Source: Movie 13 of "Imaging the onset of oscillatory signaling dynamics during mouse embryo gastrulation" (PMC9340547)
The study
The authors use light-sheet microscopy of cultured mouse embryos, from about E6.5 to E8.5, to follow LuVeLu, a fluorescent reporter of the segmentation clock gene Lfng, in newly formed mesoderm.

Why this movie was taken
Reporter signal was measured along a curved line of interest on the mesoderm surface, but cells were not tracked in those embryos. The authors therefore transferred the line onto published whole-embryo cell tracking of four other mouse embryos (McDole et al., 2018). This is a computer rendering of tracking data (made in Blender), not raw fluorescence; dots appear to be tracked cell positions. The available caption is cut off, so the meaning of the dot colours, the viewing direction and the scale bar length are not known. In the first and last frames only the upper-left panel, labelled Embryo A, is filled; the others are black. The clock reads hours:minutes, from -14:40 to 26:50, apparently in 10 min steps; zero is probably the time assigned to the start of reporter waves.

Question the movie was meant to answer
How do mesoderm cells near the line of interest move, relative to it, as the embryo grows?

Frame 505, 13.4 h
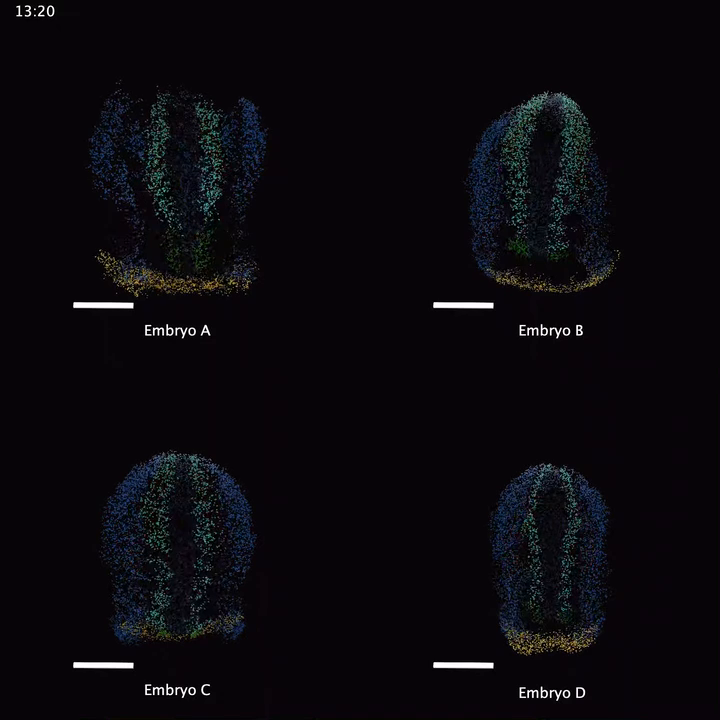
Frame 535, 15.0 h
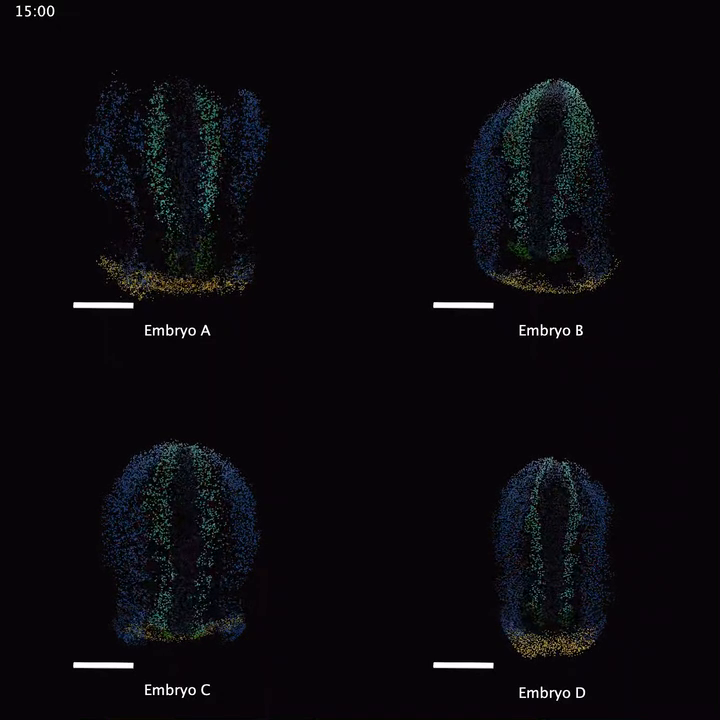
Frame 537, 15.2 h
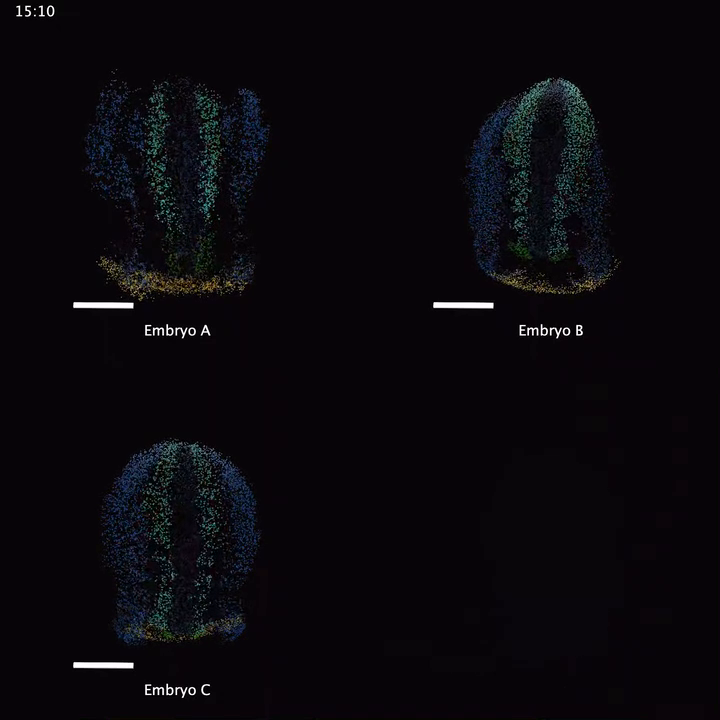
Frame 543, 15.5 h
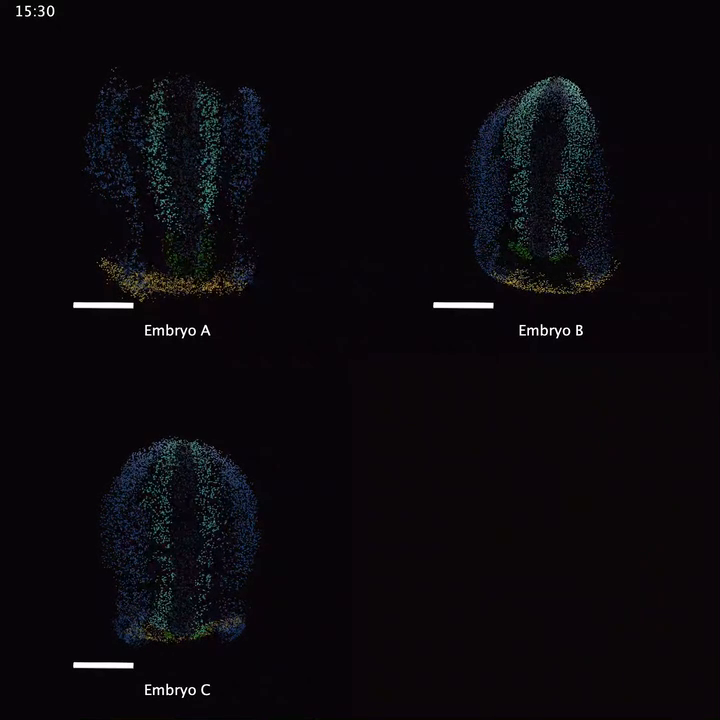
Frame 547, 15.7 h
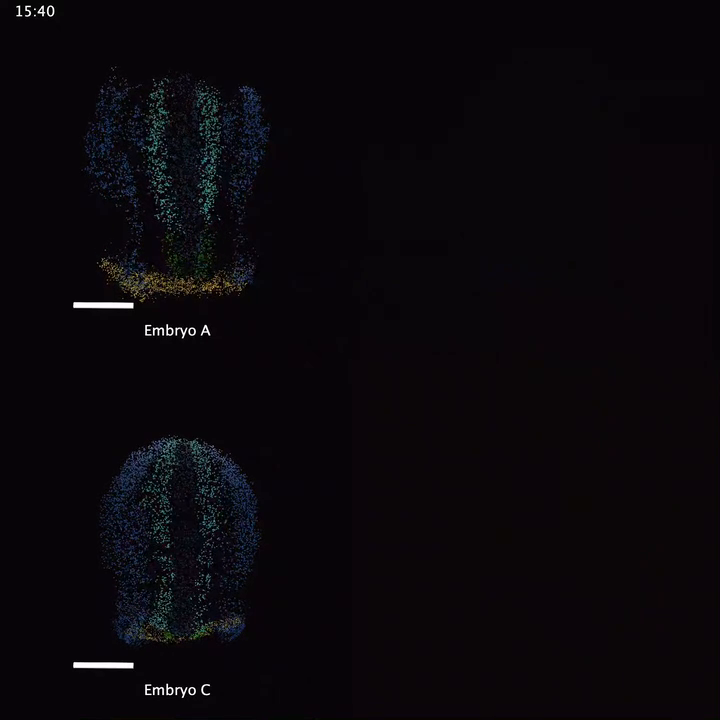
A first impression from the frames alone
Segment-like breaks appear about ten hours apart in embryos sharing one clock. C's limbs break into small clusters, roughly matched across the midline, from about 13 to 15 h. A's limbs stay nearly continuous until about 23 h and are clearly constricted only by 26.8 h. B and D show no comparable breaks when their records end near 15 h. If the breaks are somite boundaries, embryos aligned at time zero differ by many hours in segmentation stage, so a given time on the line may sample different stages. C was also the largest embryo at -10 h, which fits it being older. Uneven tracking density is the main alternative.

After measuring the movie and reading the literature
Segment gaps show late in one embryo
On one shared clock, gaps that look like early body-segment boundaries are present by about 15 hours in three of four tracked mouse embryos but barely in the fourth, which may have been given too advanced a stage or may only be shown with blurred early cell positions.

Somites, the first body segments, form in pairs from front to back. In this rendering of tracked cells the cyan limbs beside the midline are probably somitic mesoderm, so gaps in them may mark boundaries. The first reader saw gaps in embryo C at 13-15 h, in A only after about 23 h and none in B or D, and inferred very unequal stages.

The tests that would settle this, somite counts in the raw images and the tracking method of each record, cannot be run here. One that could be run, matching of gaps across the midline, came out weak: pairing passes only in A, correlation only in B and C at 13 h.

What is seen: at about 15 h, three of four embryos (B, C, D) have clear gaps in both limbs, with 2-4 troughs per limb, while A has one shallow trough on one side (pictures). So the claim about B and D is wrong, and A is the exception. A has troughs on both sides by 18 h, and most of its final ones settle after 20.9 h. The delay is therefore nearer 3-9 h than ten. C was not the largest overall; A was, from -2.5 to 10 h. Whole-limb roughness does not rise in A, and A's sides differ at the end, so its gaps are less secure than C's. C's right limb has lost dots.

What is inferred: the gaps in B, C and D are mostly somite boundaries. The paper's schedule, stable boundaries from the third wave and periods of about 130-155 min, predicts about four by 15 h, and Movie 11 shows real clefts.

What is untested: why A is late. Alignment was by hand, from ingression and diameter, so A may have been given too advanced a stage. But late-fate colours are present from the first frame, so labels were carried back, and blurring by only 5-10 um hides A's front gaps. Slower growth would look the same. I rate blur slightly ahead, and one embryo cannot decide.

The paper already warns about this alignment and limits its comparison to an early 6 h window, before most gaps; its four flow plots agree in direction. The supplement's Movie 13 page adds no colour key or somite count. Unequal staging of mouse embryos is known. What remains new is a staging caution about one embryo, with little consequence for the paper's claims.

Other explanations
1. Back-tracing blur in A, about 45%. Late-fate colours are present at -14.7 h, so labels were carried back from later times (inference). For: blurring the profile by about 5-10 um hides every front trough in A, and 8-20 um does so in B and D, so small position errors would do; troughs settle 0-9 h before the record's end in B, C and D and 1-12 h in A; one paper reports that the baseline tracker TGMM kept under 8% of cells correctly over 175 min on a mouse dataset. Against: the settling test starts from the last frame, which favours this; A has too few gaps even at its end; which tracker made these records was not read.
2. Stage offset of A, about 30%. For: fewer gaps than B, C and D at one time and fewer than expected at its end; size was one alignment criterion and A is large. Against: A is the largest from -2.5 to 10 h, so it is not simply a small young embryo.
3. Slower development of A, about 15%. Predicts the same counts; not separable here.
4. Uneven track density makes the gaps, about 25% as the main cause in C's right limb, about 15% elsewhere. For: 110 vs 190 dots, weak matching. Against: similar rounded clusters in C left, B and D.
5. Rendering or compression, under 10%: every third file frame is a repeat and the profiles step at about 13.3 h when line and red cells vanish, but all panels share this and A has 0/0 troughs just after it.

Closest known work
Nearest: PMC9340547 (opened), the source. Same: the alignment caution and the boundary schedule. Left as new: a rough gap count per tracked embryo on the shared clock, with 1 of 4 late, cause unknown.
PMC12170898 (opened, passages): aligns mouse light-sheet movies by onset of a heart reporter, with offsets of 74, 239 and 373 min in the passage seen; same problem, different marker. PMC11357989 (opened, passages): high variation in heart shape among mouse embryos of apparently similar stage, and a morphometric staging system; fixed collection, heart not somites. PMC7614077 (opened, passages): weak long-term tracking by a baseline method on a mouse dataset; bears on the blur rival. PMC13015363 (opened, passages): somite boundaries in back-traced zebrafish lineages; other animal. McDole et al. 2018 was not found in the open collection; PMC7615359 could not be opened.

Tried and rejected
Left-right dot-count correlation over the limb: null too wide. Trough pairing by circular shift: passes only in A. Correlation with shifted and reversed nulls: passes only in B and C at 13 h. Trough count below 0.5 in a fixed window: window includes the cyan-green border in A, so early counts are not gaps. Whole-limb roughness by clock and by time to end: no rise in A. Area as an age proxy: fails for A after about 12 h. Green-plus-cyan kymographs replaced by cyan-weighted ones, because A's dark band near y=240 is the border with the green population. Trough tracing from the last frame: biased to the end, so the fixed-clock count was added.

